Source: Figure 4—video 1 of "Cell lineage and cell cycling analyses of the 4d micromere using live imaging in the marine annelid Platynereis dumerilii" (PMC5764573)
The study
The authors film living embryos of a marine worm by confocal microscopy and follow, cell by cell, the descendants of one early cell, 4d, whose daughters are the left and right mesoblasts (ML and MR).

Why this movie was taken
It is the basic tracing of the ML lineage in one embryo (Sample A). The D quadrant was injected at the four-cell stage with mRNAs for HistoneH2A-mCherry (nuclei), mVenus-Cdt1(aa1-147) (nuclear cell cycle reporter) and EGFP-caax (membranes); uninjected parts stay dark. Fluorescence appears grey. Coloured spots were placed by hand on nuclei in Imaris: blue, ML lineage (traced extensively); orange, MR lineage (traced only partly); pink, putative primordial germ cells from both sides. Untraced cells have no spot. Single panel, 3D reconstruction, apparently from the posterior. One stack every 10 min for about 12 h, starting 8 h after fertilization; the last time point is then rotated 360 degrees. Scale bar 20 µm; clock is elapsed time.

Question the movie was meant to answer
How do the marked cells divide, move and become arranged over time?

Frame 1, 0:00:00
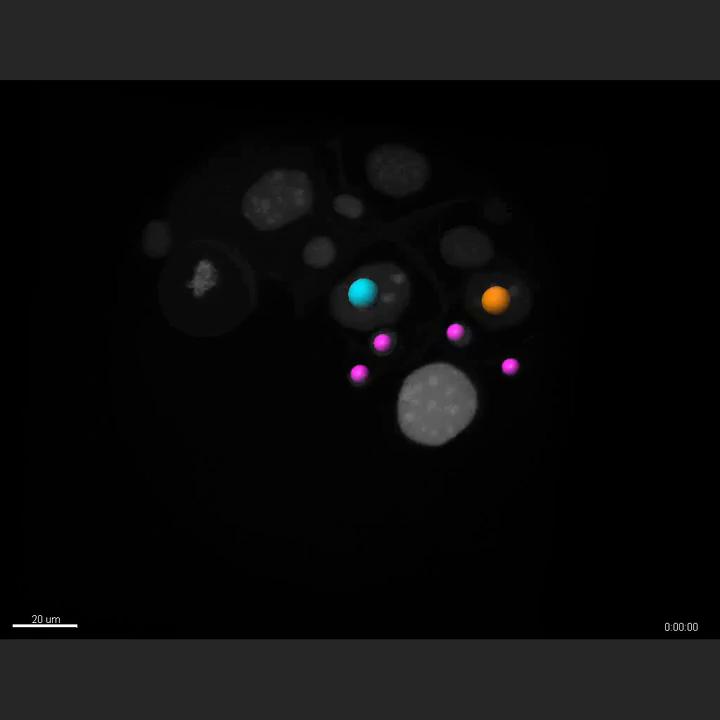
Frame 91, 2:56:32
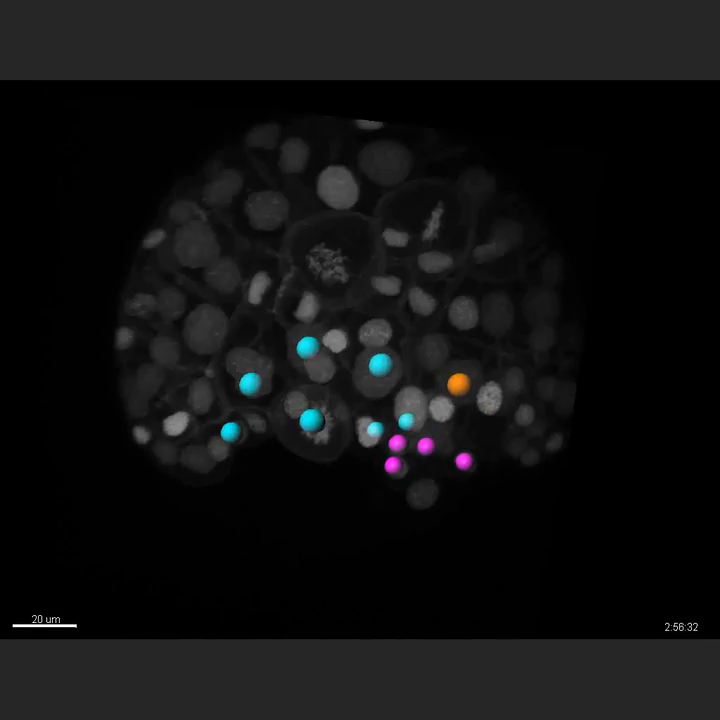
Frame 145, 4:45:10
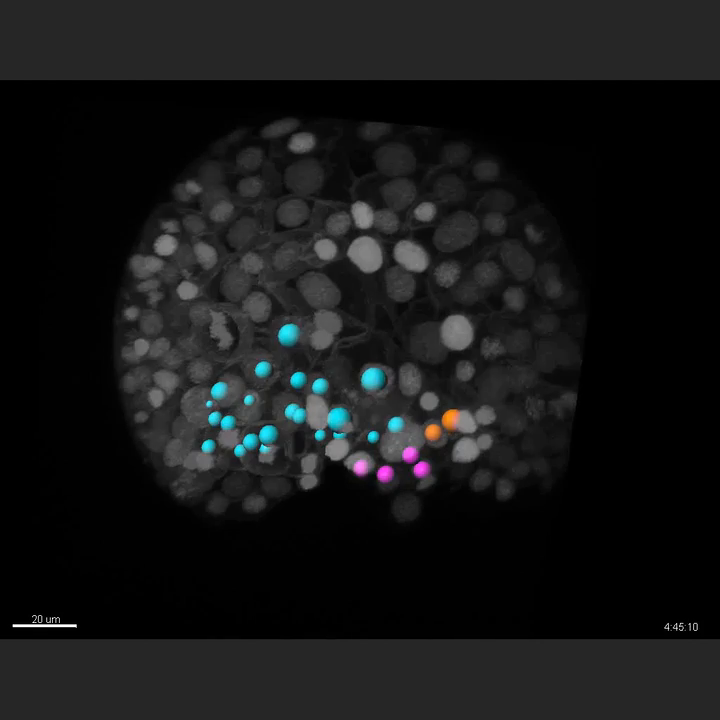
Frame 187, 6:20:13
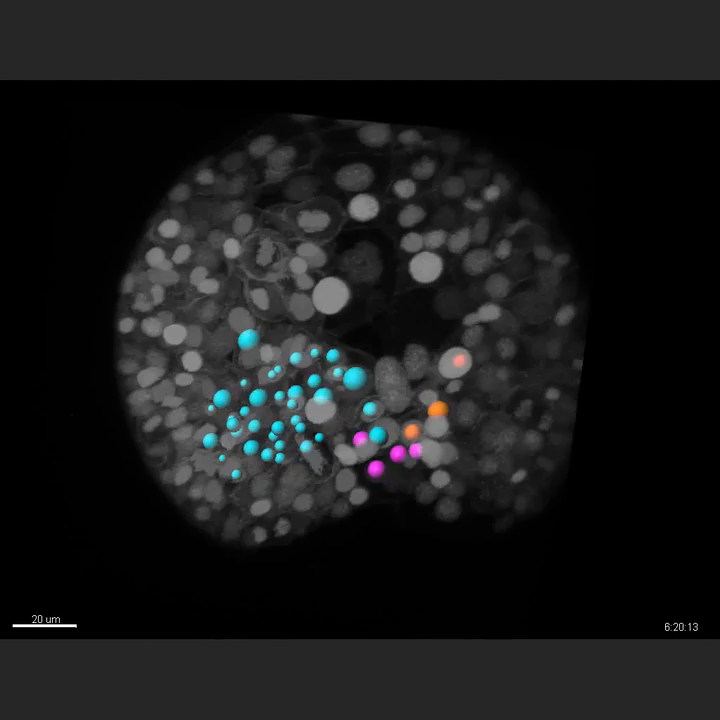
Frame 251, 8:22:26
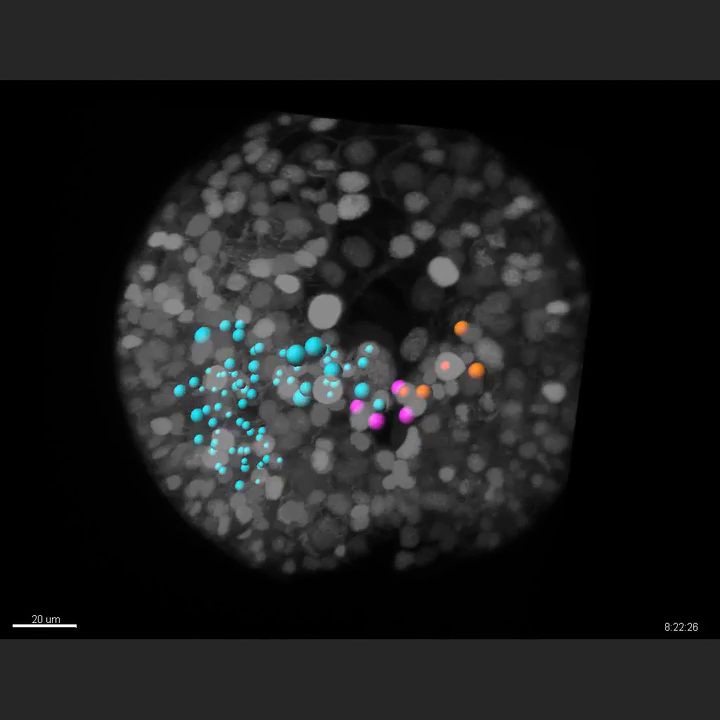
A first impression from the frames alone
The left and right midline remnants seem to leave a long pause within about one imaging interval. Seen in the notes: 8ML stays single from 3:10, divides by about 6:44, and the MR cell beside the germ cells becomes two by 6:54, although surrounding mesoderm divides fast meanwhile. Inference: similar timing on both sides suggests an inherited clock or a shared midline signal that restarts the remnants. Their position among germ cells makes them candidate growth zone founders.

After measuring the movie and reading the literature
Left and right growth-zone founders divide nearly together
In a marine worm embryo, two mirror-image cells that found the future growth zone each take about three and a half hours to divide and then do so within one imaging interval of each other, as the original paper already plots in three embryos.

Two things could not be tested. The cause of the near-synchrony needs ablation. The repeat in other embryos could not be checked in pixels, because the Sample B and C movies carry no spots.

What is seen is one embryo and one left-right pair. The mesodermal stem cells finish making larval segments by leaving a small remnant on each side, 8ML and 8MR. In the main movie both are born at clock 3:10; Figure 6 shows the left birth in raw images at the same time, and the yellow-highlighted movie confirms which cell is 8ML. After collapsing repeated frames, 8ML divides 20 intervals later at 6:44 and the right cell 21 intervals later at 6:54. The one-interval gap is at the resolution limit, the spots are hand-placed, and I could not confirm the two mitoses in the untraced colour movie. During the wait, separable left-lineage spots rise from 10 to about 33, while 0 of 4 germ cells divide.

The reading of a pause that is restarted is weaker. The authors' annotation of one 8ML cell shows a short G1 and a long G2, and 5 of 5 plotted left and right series look alike. That is slow progress; arrest and release are not shown. The growth-zone fate is the authors' own proposal, based on lineage and position.

The paper already reports this. It compares both sides in three embryos, says later divisions are at about the same time 'but not perfectly simultaneously', and plots the trees. From those trees, first-division offsets are about 10, 22 and 17 min in A, B and C, with the right side later in A and C but earlier in B. So near-synchrony holds in 3 of 3, two of them on the authors' tracing alone.

The evidence on mechanism is mixed. In B the gap widens to about 60 and then 71 min, matching its reporter plots, which disfavours a signal that keeps resetting both sides in that embryo. But C closes to under one interval at round two, A changes within error, and trees aligned at the top may hide birth differences. I favour separately inherited cycle length only slightly, and an early shared signal remains open.

The nearest work opened besides the source describes generally synchronous paired divisions with slight asynchrony in the snail Crepidula. What remains new is an unstated drift in 1 of 3 embryos, read from a figure. The finding is real, expected for bilateral lineages, and already in print.

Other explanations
1. Shared midline or germ-cell signal. For: both cells lie by the germ cells; offsets are small in 3 of 3, and C re-aligns at round two. Against: B (1 of 3) separates by about 22, 60 and 71 min over three rounds, which argues against repeated tight resetting in that embryo only. A single early permissive signal is not excluded. Untested, about 25%.
2. Global developmental or temperature clock. For: shared environment. Against: 8ml and neighbours cycle several times meanwhile. It could help alignment without explaining the slow cycle. About 20% as main cause.
3. Chance alignment. Against: 3 of 3 embryos with first-round offsets of 1 to 2 intervals on cycles of about 18 to 21. About 5%; only three pairs.
4. Tracing artefact. Against: continuous small orange spot in frames 133 to 205 and an agreeing tree, but the tree comes from the same hand tracing, so it is not independent. About 5% for the event; a one-time-point error is quite possible.

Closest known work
Nearest: PMC5764573 (opened, source): same cells, timing, Cdt1 traces and proposed fate. Left as new: only the unstated widening of the offset in 1 of 3 embryos.
PMC3724503 (opened, passages; Crepidula 4d): paired ML and MR progeny generally form synchronously with slight asynchrony; a snail, earlier divisions.
PMC2676505 (opened, passages; Ilyanassa): near-synchronous left-right divisions and long cell-specific cycles; a snail, mostly ectoderm.
PMC3348064 (opened, passages; Platynereis EdU): growth-zone cells label at 14-24 hpf, germ cells do not; no single-cell left-right timing.
PMC6805352 (search listing only, not opened): annelid brain lineage.

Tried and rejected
Automatic right-side spot counts fail when spots overlap, so separations were checked by eye. First clock crop missed the text and was repeated. Samples B and C could not be traced in their unmarked, saturated projections. Mitotic figures in Fig 3-video 1 could not be assigned. Leech timing search gave no relevant openable paper. The earlier idea that Sample B argues against any shared signal was narrowed: it is one embryo, and C does not show it.

